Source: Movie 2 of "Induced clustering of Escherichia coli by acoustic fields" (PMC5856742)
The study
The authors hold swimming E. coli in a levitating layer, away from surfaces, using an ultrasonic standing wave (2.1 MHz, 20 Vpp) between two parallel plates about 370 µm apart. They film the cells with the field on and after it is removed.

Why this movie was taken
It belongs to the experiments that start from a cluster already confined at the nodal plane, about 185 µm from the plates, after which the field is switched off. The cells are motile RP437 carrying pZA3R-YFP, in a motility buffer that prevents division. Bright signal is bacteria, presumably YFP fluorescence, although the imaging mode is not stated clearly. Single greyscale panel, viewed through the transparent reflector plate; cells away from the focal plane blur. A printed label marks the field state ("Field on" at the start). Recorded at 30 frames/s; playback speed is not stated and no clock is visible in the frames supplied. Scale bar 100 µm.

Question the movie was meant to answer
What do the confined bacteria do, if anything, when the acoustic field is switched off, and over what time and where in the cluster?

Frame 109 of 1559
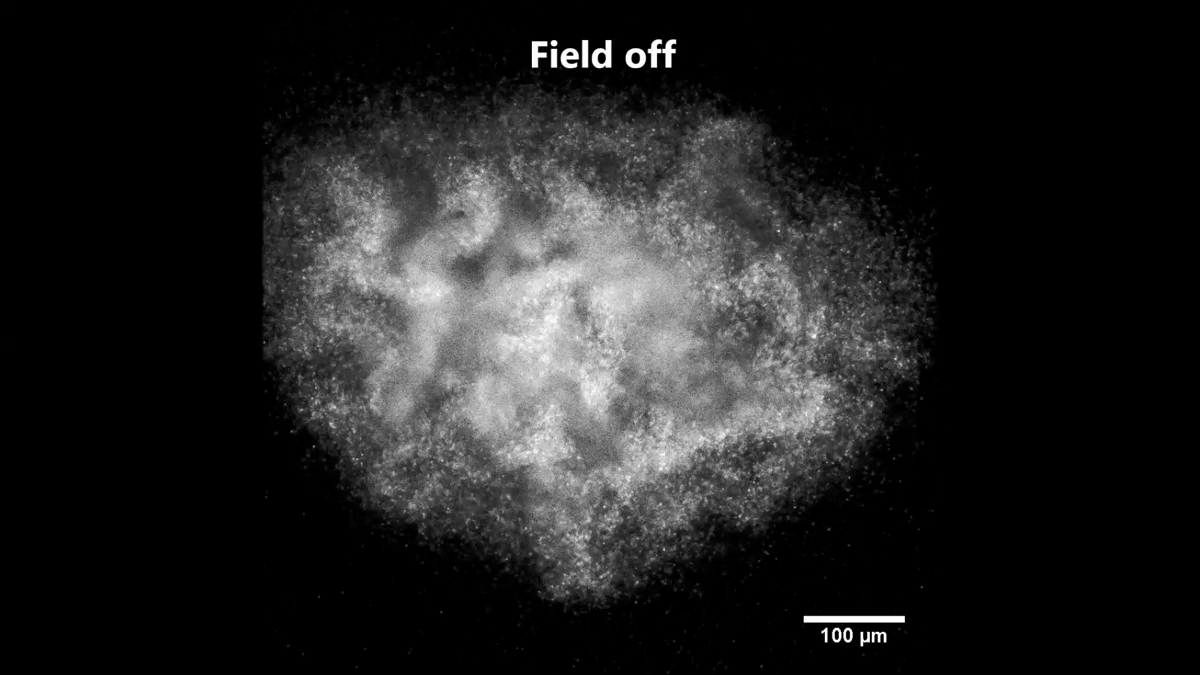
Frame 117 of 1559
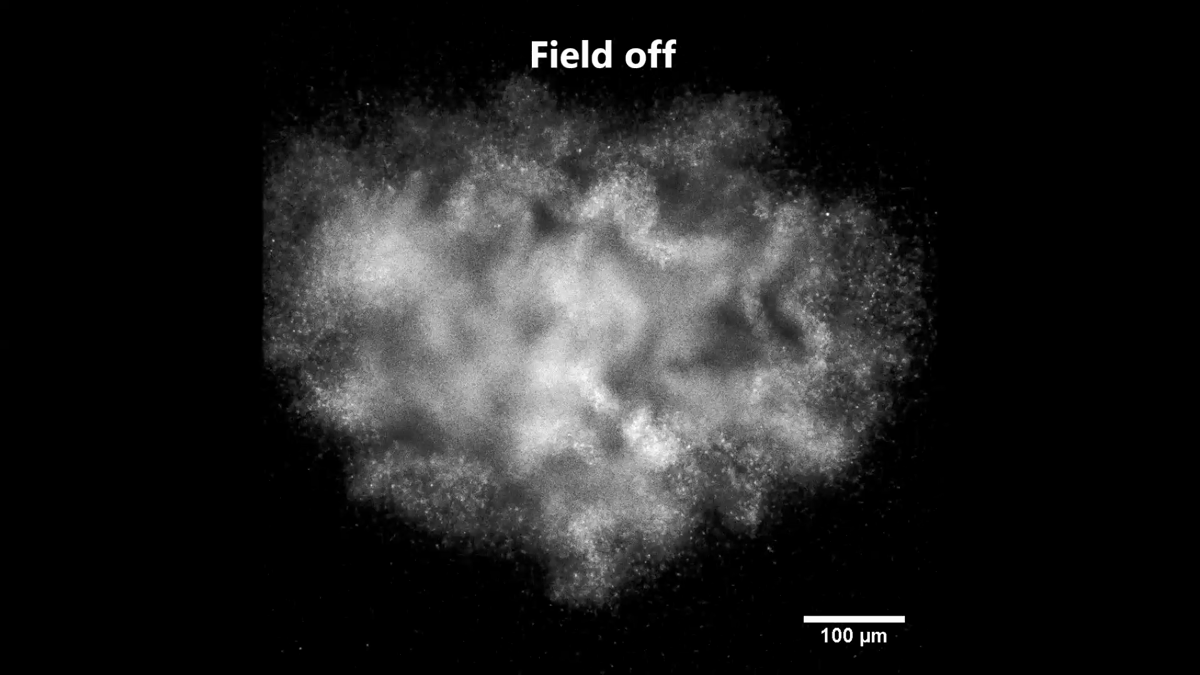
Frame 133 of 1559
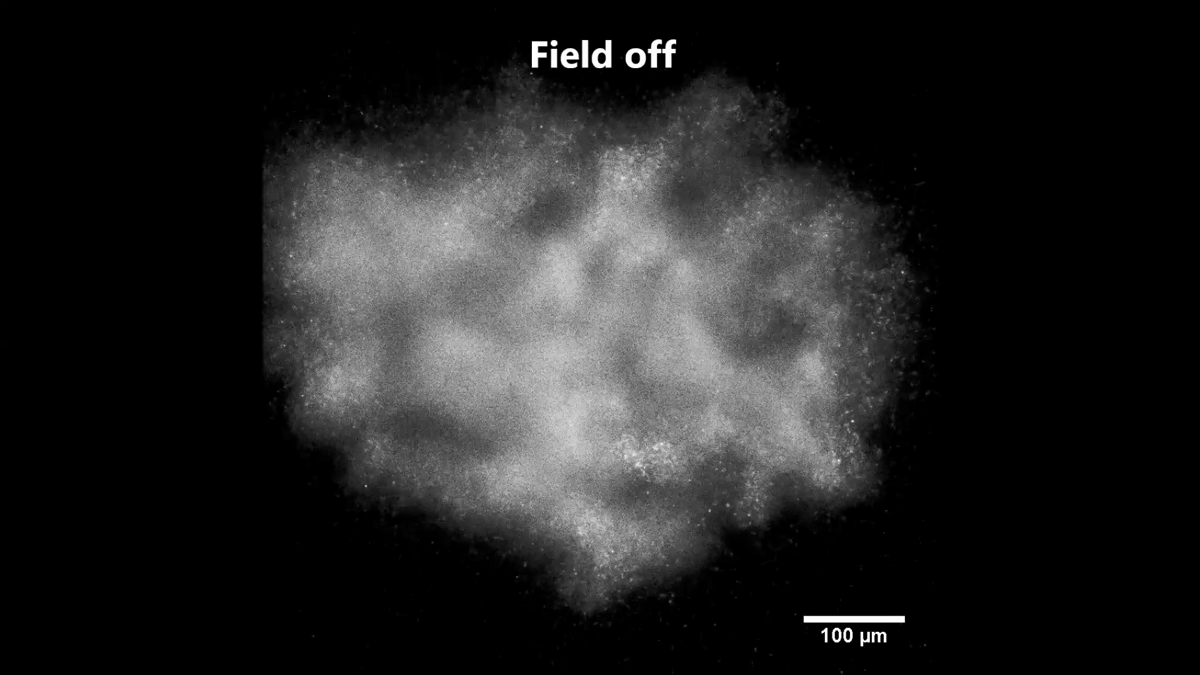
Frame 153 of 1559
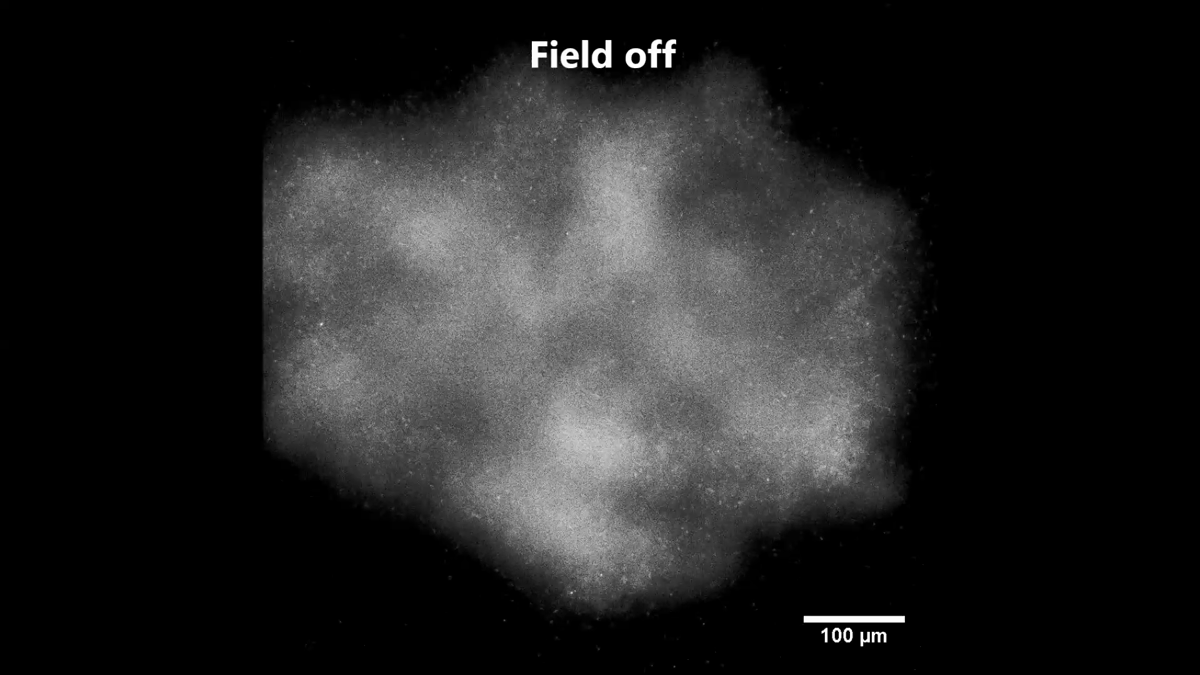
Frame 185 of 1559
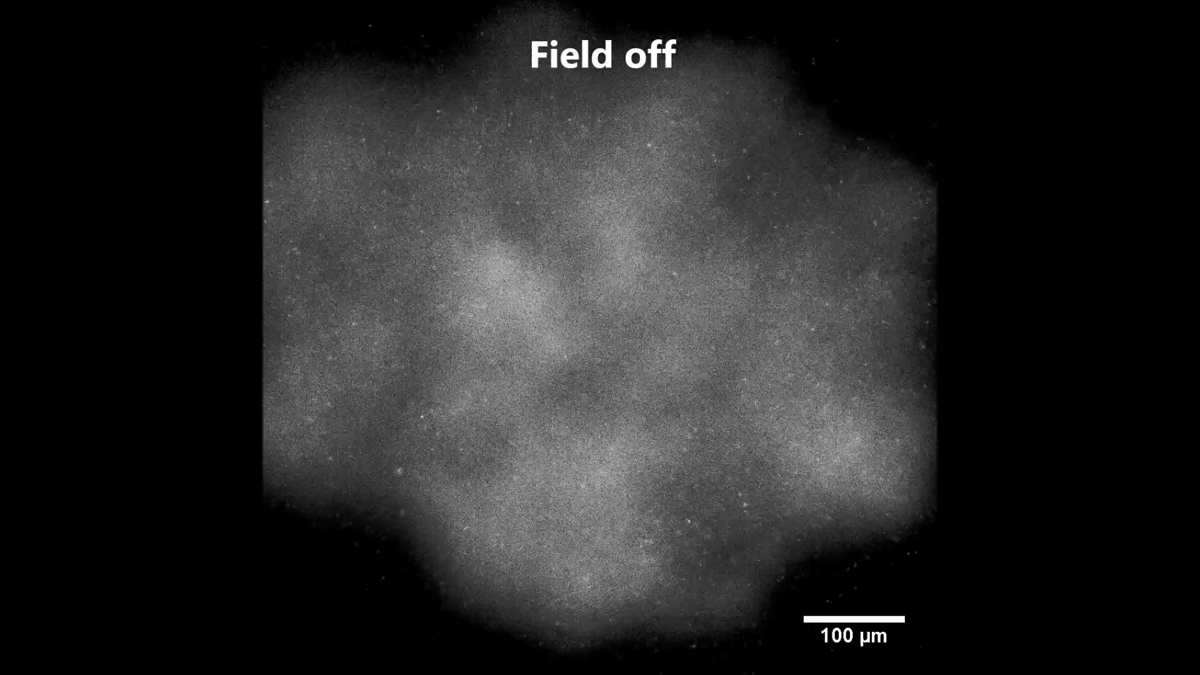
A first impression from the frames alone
The released layer breaks into dense bands and depleted gaps everywhere at once, in about 0.3 s. Seen: the smooth cluster at frame 89 is split by frame 109 into curved bands, tongues and dark gaps tens of micrometres wide, before the footprint grows much. Some gaps are nearly as dark as the background. Widefield light from out-of-focus cells would still add haze, so these columns of fluid probably lost cells sideways, not only through tilting or defocus. Independent run-and-tumble swimming at about 20 µm/s should smooth density rather than pattern it. Inference: a collective flow instability of a dense pusher sheet once the acoustic force that flattens it is gone. The study reports rapid spreading after removal of the field; the background does not mention a patterning stage before it. Sinking plumes or a switch-off transient remain possible.

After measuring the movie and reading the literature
Freed bacterial sheet tears into bands in 0.3 seconds
In one film, a flat layer of swimming E. coli broke throughout into bright bands and thinner gaps within about a third of a second after the sound field was switched off; a second swimming layer did so weakly, and a layer of nearly motionless cells showed no early bands and sank.

Cause cannot be proved here: no paralysed, density-matched or side-view control exists, and each condition was filmed once. What follows is one strong event among three releases.

The event is real. In Movie 2 the layer is smooth while trapped, with contrast near 0.06. It reaches 0.10 at frame 103, peaks at 0.205 at frame 115 and fades by 223. Core, middle and rim rise together. The gain sits at 70-125 um, not at 20-33 um, and the footprint grows only about 7%. At 30 frames/s this takes a few tenths of a second, consistent with the paper's 0.33 s panel. The gaps keep about half their brightness, so they are thinned rather than empty, while the brightest places gain over 50%. Cells also leave focus at the same time, so sideways and vertical motion are mixed.

The other releases differ. Movie 3 patterns weakly over about 1.3 s. Movie 4, held about three hours, shows no added contrast for about 2.7 s after its texture first changes; it sinks and mottles later. The ranking follows how lively the cells are beforehand: texture correlation over 0.1 s is 0.01 in Movie 2, about 0.14-0.42 over 0.13-0.07 s in Movie 3 and 0.94 in Movie 4. That favours swimming as the driver and speaks against gravity or a switch-off jolt, which should have touched Movie 4 too. But Movie 4 is also aged and entangled, and sound intensity may differ between clusters.

Several measurements did not help. The authors credit higher concentration in Movie 2; my two density estimates disagree (2.3-fold; 1.15-fold), so I neither confirm nor use it. Flow vectors before release persist weakly (0.17-0.20), but their speeds match those from unrelated frames, and flow before release does not predict flow after it (0.02). Thus an existing bacterial turbulence freed from flattening, and a new bending of the sheet, remain indistinguishable. Rough stress estimates allow an active origin and make weight look too slow, but rest on textbook values.

The source paper shows the pattern in Figure 4A and calls it 'a swarming-like motion'; it does not measure or explain it, and ring averaging removes it (Figure 5). The nearest known result is the sudden instability of dense B. subtilis droplets on release, with a similar time and a threshold, but at the droplet's edge near a surface. What is left as new is break-up through the interior of a wall-free E. coli sheet, seen strongly once. I score it a new case of a known kind.

Decisive test: paralysed and motile cells at equal areal density, with a recorded trigger and side view.

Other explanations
1) Switch-off transient (decaying streaming, thermal convection, jolt), about 15%. For: timing locked to release; acoustic hot spots may differ between clusters; no trigger record. Against: 2 other releases in the same kind of device show little (Movie 3) or none early (Movie 4); streaming should die in about 0.03 s (viscous time, inference). 2) Sinking plumes, about 10%. For: Movie 4 sinks fast (text) and its later mottling shows passive-like layers can become uneven. Against: Movie 4 lost sharpness from about frames 331-343, before its label at 349, yet contrast stayed 0.067-0.071 to frame 415, about 2.7 s, against 0.3 s in Movie 2; estimated gravity rate only about 0.1-0.3 per s (inference). 3) Defocus, tilt or folding in projection, about 5% as sole cause. For: focus loss is real, and a folded sheet would project as bright bands. Against: sharp granular bands lie beside gaps that lost half their brightness; blur smooths. 4) Independent dispersal or swim pressure alone, about 4%: gives spreading, not internal bands. 5) Splice, scaling or label artefact, under 1%: brightness continuous within a few per cent, kept frames not repeated, label outside the measured rows.

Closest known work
Nearest: PMC5883006, Instability of expanding bacterial droplets (opened). Same: dense motile bacteria held by an external drive become unstable within 0.15-0.4 s of release, in a thin layer, with smooth expansion at weaker drive or lower density; attributed to self-propulsion and hydrodynamic interaction. Differs: B. subtilis near a free surface, small disk under a spinning particle, an edge instability, expansion stays in the layer. Left as new here: an E. coli sheet away from walls breaks up through its interior, core and rim together, at about 100 um while cells leave its plane, in 1 release. PMC4792924, Acoustic trapping of active matter (passages opened): acoustic release of Janus swimmers, a radial travelling wave, no banding in the passages read. PMC9617906, active crosslinked gels (passages opened): extensile networks bend in-plane or buckle out of focus; microtubules, not bacteria. Source: PMC5856742 (opened).

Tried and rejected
Density difference between Movies 2 and 3: two estimates disagree (2.3-fold in a check, 1.15-fold), withdrawn. Pre-release flow speed: withdrawn, unrelated frames give similar values. Playback rate from late Movie 2 cell tracks: 110 links, median 12 um/s, against a stated 24-26; search biased to slow cells, so the clock rests on Figure 4A. 'Gaps as dark as background': not supported. Searches 20-22, 26, 27, 29, 30, 34, 35 found no other paper on break-up of a released levitated bacterial sheet, but cover only titles and abstracts of open papers.

